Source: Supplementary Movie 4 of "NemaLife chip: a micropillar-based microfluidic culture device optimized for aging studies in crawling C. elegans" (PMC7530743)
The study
The authors built a transparent PDMS chip in which C. elegans live among micropillars in liquid with bacterial food, and tested whether lifespan and health measures can be scored in it.

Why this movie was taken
It is an example recording for scoring pharyngeal pumping, the rhythmic contraction of the feeding organ, by eye in an unrestrained worm. One day 1 adult (about 60-65 h after hatching; probably wild type) is filmed in the chip with E. coli OP50 food present. Imaging is transmitted light on a stereo microscope, with no fluorescent marker. The regularly spaced circles are pillars (probably the standard chip: nominal diameter 60 µm, gap 100 µm). Chambers can also hold eggs and larvae. Frame rate 20 per second, so 130 frames cover about 6.5 s. No scale bar or clock. In the paper, pumping was counted from the isthmus/terminal bulb of the pharynx.

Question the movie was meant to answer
Can pharyngeal movement be followed in a freely moving worm among the pillars, and what does it look like at this age?

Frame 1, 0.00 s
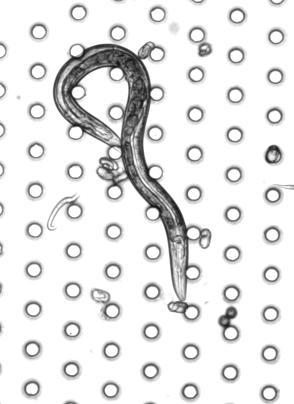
The feeding organ here is the pharynx, a muscular tube at the front of a hermaphrodite *C. elegans*. Its corpus and terminal bulb contract almost together, drawing in bacteria and trapping them as the muscle relaxes. Slower isthmus peristalsis carries them back to the grinder in the terminal bulb, which crushes them before they enter the intestine. The muscle has its own rhythm; in other work, cholinergic MC neurons speed it to about 4-5 pumps per second on food, and M3 neurons hasten relaxation. At 20 frames per second, each such pump would span only four or five frames. The test is whether that rhythm can be read while the body-wall muscles move the head.

The head is probably the lower end: a clear, bluntly tapering region, about a seventh of the visible body length, meets the dark, granule-filled intestine at a cup-like border, where the terminal bulb should lie. The other end, probably the tail, folds back against the midbody, so the body wall holds a deep bend around several pillars. Rounded bodies at midbody are probably oocytes or embryos; egg-like objects and a thin larva outside fit a reproducing population, though not necessarily this worm's brood. One frame cannot show whether the pharynx is pumping.

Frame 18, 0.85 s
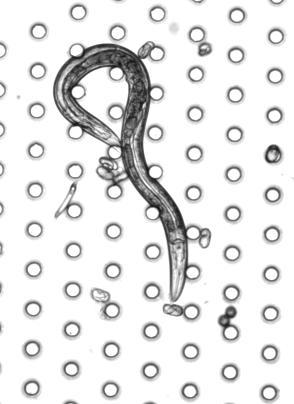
The pharynx is pumping while the worm forages in place. In the terminal bulb, just in front of the intestine, the dark grinder slides back toward the intestine and forward again: it lies back at 0.00-0.05, 0.25-0.40 and 0.65-0.75 s and forward at 0.10-0.20 and 0.45-0.55 s. That is one stroke about every 0.35 s, near three per second. The travel is small, roughly 4 µm if the eggs nearby are about 50 µm long. In other work, terminal-bulb contraction crushes the bacteria and passes the debris to the intestine at about 200 pumps per minute (PMC6499512), so the backward phase is probably the contraction.

Meanwhile head muscles swing the nose quickly: it bends to one side by 0.30 s, to the other by 0.55 s, and back by 0.85 s, about half a second per cycle. The grinder keeps a faster beat and the bulb hardly tilts, so head bending alone does not explain its motion. The midbody bend and folded tail hold position against the pillars, so this is not a crawling wave. In other work, RMD, IL1 and OLQ neurons shape such nose movements. The nose also knocks the egg-like body beside it, which shifts passively. Nearby, the small larva straightens and folds in one vigorous body bend.

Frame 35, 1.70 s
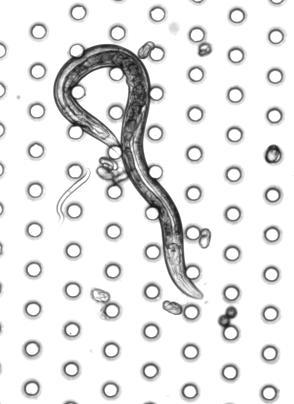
The worm has gone from nose flicks to a full head sweep, probably searching its surroundings without travelling, and it goes on pumping throughout. Neck and head muscles on one side shorten until the nose reaches a neighbouring pillar at 1.05 s and stays there until about 1.20 s. The opposite side then takes over, straightening the head by 1.40 s and curving it round a pillar on the other side by 1.70 s. This half-cycle takes about half a second, as long as the whole earlier swing. In other work, SMD and RMD motor neurons drive such alternation. The terminal bulb edges headward by about a tenth of a pillar spacing as the neck straightens, while the midbody loop and tail hold, so the bend has not become a crawling wave.

The corpus is flexed passively with the head, making its shape changes hard to interpret. The grinder keeps its rhythm: it lies back against the intestine at 1.00, 1.35-1.40 and about 1.70 s, and forward at 1.10-1.25 and 1.45-1.55 s. The interval is still about 0.35 s even as the head reverses its bend, so pumping and head movement run on separate clocks.

The larva straightens, curls into a hook, then reopens, confirming independent active bending.

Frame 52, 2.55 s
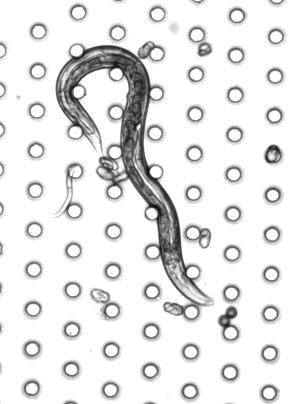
The worm has started to crawl forward, so foraging in place has given way to travel. The midbody contents begin to slide headward at about 1.75 s and have gone about 0.3 of a pillar spacing by 2.55 s; the pharynx-intestine border covers a similar distance, most of it after 2.05 s. The tail withdraws and swings off the pillar it lay on, while the midbody loop largely keeps its path around the pillars. Forward movement at both ends fits a body wave, with dorsal and ventral muscles pushing against fixed supports. In other work, AVB command interneurons and B-type motor neurons drive this gait.

Nose swings continue on top of a lasting head bend: the nose curves to one side, straightens by 2.00 s, curves again by 2.10-2.25 s, straightens by 2.40 s and returns by 2.55 s.

Pumping carries on into travel. As the bulb moves and tilts the grinder's outline blurs, but measured against the intestine it still lies back at about 2.00 and 2.35-2.40 s and forward at 2.10-2.25 and 2.50-2.55 s. The worm therefore does not stop feeding movements to start crawling.

The larva folds one end into a tight hook by 2.25 s, then reopens it across a pillar.

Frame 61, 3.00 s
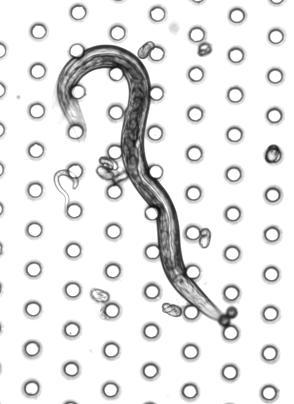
The worm keeps crawling forward, sliding along the path its body has already set between the pillars. The midbody contents move headward by 0.25-0.3 of a pillar spacing in 0.45 s, about 0.055 body lengths per second, while the body outline there barely changes; the pharynx-intestine border goes farther, about 0.4 of a spacing, as the neck also straightens. With nearby eggs taken as 50 µm long, the body speed is roughly 0.06 mm/s. Body-wall muscles are probably passing bends rearward against the pillars. The tail follows, withdrawing gradually and then swinging outward, fast enough to blur at 3.00 s. That late swing may combine active bending with release of strain as it passes a pillar.

The head still searches: the nose curves to a pillar by 2.70 s, then reverses within about 0.2 s and reaches the dark bodies ahead by 3.00 s. The grinder lies back toward the intestine at about 2.65-2.75 s and is forward again by 2.90 s, in step with the earlier beat. Since the start it has made about eight strokes in 2.7 s, three per second. Bending of the neck makes single strokes less sure from 2.75 s.

The larva progressively hooks its upper end around a pillar.

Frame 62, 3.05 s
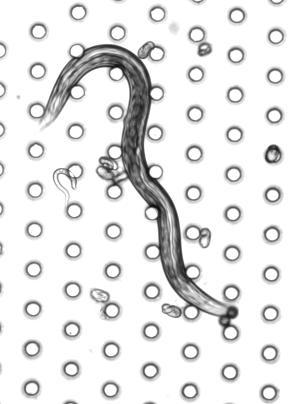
The tail has sprung free of the pillar it was curled around, probably releasing elastic energy stored in the bent body. The swing that blurred it at 3.00 s is complete by 3.05 s: in this one frame the tip moves outward by about one pillar spacing, and the rear body straightens from a hook to a gentle curve. Taking the eggs as a 50 µm ruler, that is roughly 2 mm/s, some thirty times the crawling speed. Such abruptness favours recoil of the pressurised body and cuticle over muscle bending alone, though active contraction on the outer side may help.

The whole trunk surges too: the midbody contents jump headward by about a tenth of a pillar spacing and the pharynx-intestine border by about a sixth, three to four times their usual step between frames. The larva does not jump, so this is the worm and not a gap in the recording. The caught tail was probably holding the body back.

The nose meanwhile curves from one dark body to its neighbour, continuing the search. The surge smears the grinder for this frame, so its faintness says nothing about pumping. The larva keeps its hook.

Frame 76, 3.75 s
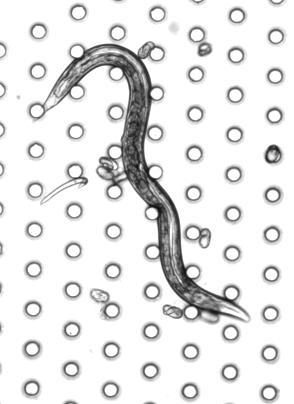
The worm goes on crawling at a slower pace after the tail's release, still searching with its head. A small bulge at mid-length, probably the vulva, and the contents beside it slide headward by about a quarter of a pillar spacing from 3.15 to 3.75 s, so the body wave has slackened but not stopped; the freed tail rests against a pillar.

Head muscles still alternate: the nose bends one way at 3.15 s, swings across by 3.30-3.40 s, returns by 3.65 s and reverses by 3.75 s. The half-second cycle matches the first swings. The head pushes past the two dark bodies, which slip rearward between 3.40 and 3.65 s and become paler and more oval, probably eggs tipped from standing on end.

Once the surge is over, the bulb and grinder are clear again from 3.15 s. The grinder lies near the intestine at about 3.35-3.40 s, stands off at 3.45-3.55 s and is close again by 3.70 s, probably one more pump at the earlier pace, before the displaced eggs partly obscure the pharynx.

The larva releases its hook between 3.15 and 3.40 s, extending off the pillar.

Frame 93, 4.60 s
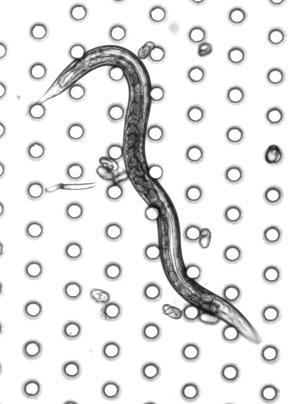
The worm pauses and then creeps forward as its head bends into the next gap between pillars. The trunk comes to rest at about 3.80-3.85 s and stays put until 4.25 s while the nose goes on searching. It then advances about 0.15 of a pillar spacing between 4.30 and 4.55 s and rests again. The nose swings to one side by 4.05 s, then sweeps across and curls round a pillar by 4.30-4.45 s before opening and extending past it at 4.60 s. From one extreme to the other takes about 0.4 s, so this sweep is slower and deeper than the half-second nose swings. The body advances just while the nose is curled on the pillar, which fits a gentle body wave following a course set by the head. Contact with the pillar may help trigger the re-extension.

Pumping cannot be scored here. The terminal bulb region lies over an egg, and the dark patch there stays with the egg as the head moves, so it is probably overlap rather than the grinder. This is a gap in the record, not evidence of a pause in feeding.

The larva, hooked again at 3.75 s, uncurls by 4.20 s, then narrows at one end with a dark crossing, probably a fold or roll.

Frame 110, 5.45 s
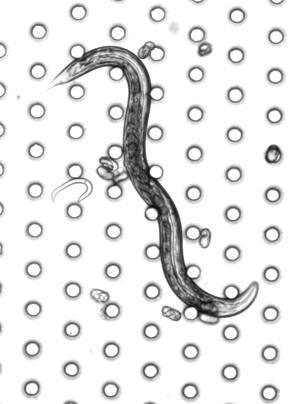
The worm is making one long, one-sided head turn, probably steering into a new gap between pillars. Body-wall muscles on one side shorten while the other side lengthens: the head swings quickly from 4.60 s to a first bend at 4.95 s, eases slightly, tightens again to about 5.25 s, and after another small easing hooks round a pillar at 5.45 s. Unlike the earlier nose swings, it never crosses to the other side for over 0.8 s; smaller flicks ride on a held bend. In other work, SMDD motor neurons are required and sufficient for head bending and coordinate steering by sensing stretch (PMC6010301).

The trunk stands still until about 5.05 s. The midbody contents then move headward by about a fifth of a pillar spacing by 5.45 s, and the tail slides off its pillar, so forward crawling has resumed behind the head while it is still turned.

With the head clear of other bodies, fine lines along the pharynx, probably its lumen, bend with it. The dark patch still stays beside the egg, so the grinder cannot be identified reliably and pumping remains unscored.

The larva stays nearly straight until 5.00 s, then bends from one end into an arch by 5.45 s.

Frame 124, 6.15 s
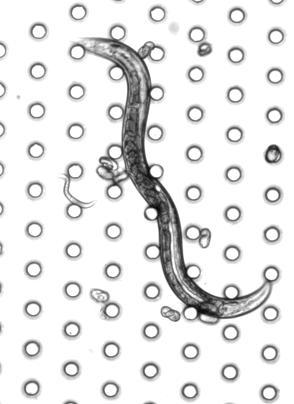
The worm keeps crawling forward while its head reverses out of the long turn and probes again. The head muscles open the hook between 5.55 and 5.70 s, straighten the head by 5.80 s, then re-bend it toward the same side until the nose reaches the next pillar at about 5.95-6.05 s. The turn was therefore released rather than tightened into a reversal or a full change of course.

The trunk follows its existing path: a pale cross-line in the midbody contents moves headward by about a quarter of a pillar spacing, mostly before 5.70 s and then with a short halt. On the egg ruler that averages roughly 0.03 mm/s. The tail withdraws slowly until 5.90 s, then swings rapidly past its pillar, blurring at 6.10-6.15 s. Recoil probably contributes, as in the earlier release.

Forward travel brings the pharynx-intestine border out from behind the egg, where the grinder reappears from about 5.70 s, and it is moving. It lies back near the intestine at 5.75-5.80 s, forward at 5.90-5.95 s and back again at 6.05-6.15 s. That is one pump in about a third of a second, the pace seen before the egg hid the bulb.

The larva opens its arch and passes through an S-shape into an opposite curve.

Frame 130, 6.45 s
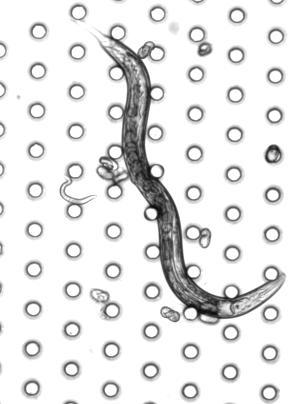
The worm crawls on, still pumping, while its head muscles release the last bend. The nose uncurls from 6.20 s and by 6.30 s lies almost straight past its pillar. The midbody cross-line and the pharynx-intestine border both move headward by about a quarter of a pillar spacing in 0.3 s. On the egg ruler that is roughly 0.08-0.1 mm/s, about three times the recent average. The tail finishes swinging over several frames, then is drawn headward with its thin tip trailing. That slower swing leaves more room for muscle and dragging than the abrupt recoil at 3.05 s.

The pale stripe along the trunk fades from about 6.30 s although the pillars stay sharp, so the worm probably rolls slightly or its organs shift.

Travel and straightening bring the terminal bulb clear of the egg. The grinder, back at 6.15 s, moves away from the intestine again by 6.25-6.40 s, the forward half of another pump. Its rhythm therefore resumes in view at the same pace after the hidden stretch, in a worm that is crawling and turning its head; whether every pump in between occurred cannot be seen.

The larva tightens its curve, with one end hooking beneath a pillar.

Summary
The pharynx draws in and grinds bacteria with its own muscle rhythm, while body-wall muscles move the head that contains it. Here the two run side by side: the grinder beats about three times per second while the head swings at about two per second or slower.

- 0-1.7 s: The worm foraged in place and pumped steadily. Nose swings lasted about half a second and then widened into a full head sweep, while the looped trunk held against the pillars.
- 1.75-3.0 s: It crawled forward along its existing body path, still swinging its nose and pumping. Its muscles probably pushed bends against the pillars.
- 3.00-3.05 s: The hooked tail sprang free within about two frames and the trunk surged headward, probably as stored elastic strain was released.
- 3.15-4.6 s: Crawling slowed, halted at about 3.85-4.25 s, then became a brief creep, while the head probed and displaced two probable eggs.
- 4.6-5.45 s: One long head turn hooked the nose round a pillar; the trunk stood still until about 5.05 s, then moved on.
- 5.55-6.45 s: The head opened, re-bent and straightened while crawling continued. The tail swung free again, more gradually, and the grinder came back into view, still pumping.

A nearby larva bent independently throughout.

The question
Yes: pharyngeal movement can be followed in this freely moving worm, though not in every frame. Measured against the pharynx-intestine border, the grinder slides back and forth by a few micrometres. It made about eight strokes from 0 to 2.7 s, spaced 0.30-0.35 s apart, or about three per second (180 per minute). That is close to the roughly 200 per minute reported in feeding worms (PMC6499512). The beat persists through nose swings, a large head sweep and the start of crawling. The bulb's tilt does not share its period, so bending is not its cause.

About one further pump is probable at 3.35-3.70 s, and one and a half are seen at 5.75-6.45 s at the same pace. The tail's recoil smears the bulb at 3.05 s and an egg hides it from about 3.8 to 5.7 s, so a complete count is not possible. The stroke is less than two pixels, so single strokes are less certain than the rhythm. The paper's day 10 recording, measured the same way, shows about 2.7 strokes per second with a larger, clearer grinder mark. One worm at each age, each filmed for a few seconds, cannot show an age difference.

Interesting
1. Tail recoil. The release by 3.05 s, with the trunk surging, suggests that a caught tail stores strain and brakes crawling. I am moderately confident. High-speed imaging of paralysed worms and cuticle mutants released from the same bend would separate recoil from muscle.

2. Three rhythms in one head. Pumping at three per second, nose swings at about two per second and slower bends overlap, and one turn stayed on one side for over 0.8 s with small flicks riding on it. The pattern is clear. That separate circuits, or pillar contact, set the head timescales is a guess. Head-curvature and grinder tracking together, with RMD or SMD silencing and in touch mutants with and without pillars, would test it.

3. Scale. The adult spans about eleven pillar spacings, or roughly 1.7 mm at the nominal dimensions, which is long for day 1. The eggs beside it measure about half a spacing by a quarter, so at the nominal size they would be about 80 by 42 µm, against about 50 by 30 µm in other work (PMC6053242). Taking the eggs as the ruler makes the pillar spacing about 100-115 µm and the worm about 1.1-1.25 mm, more plausible for a young adult. The pillars are therefore probably smaller than assumed, and speeds here use the egg ruler. My confidence is moderate; calibrating the pillars would settle it.

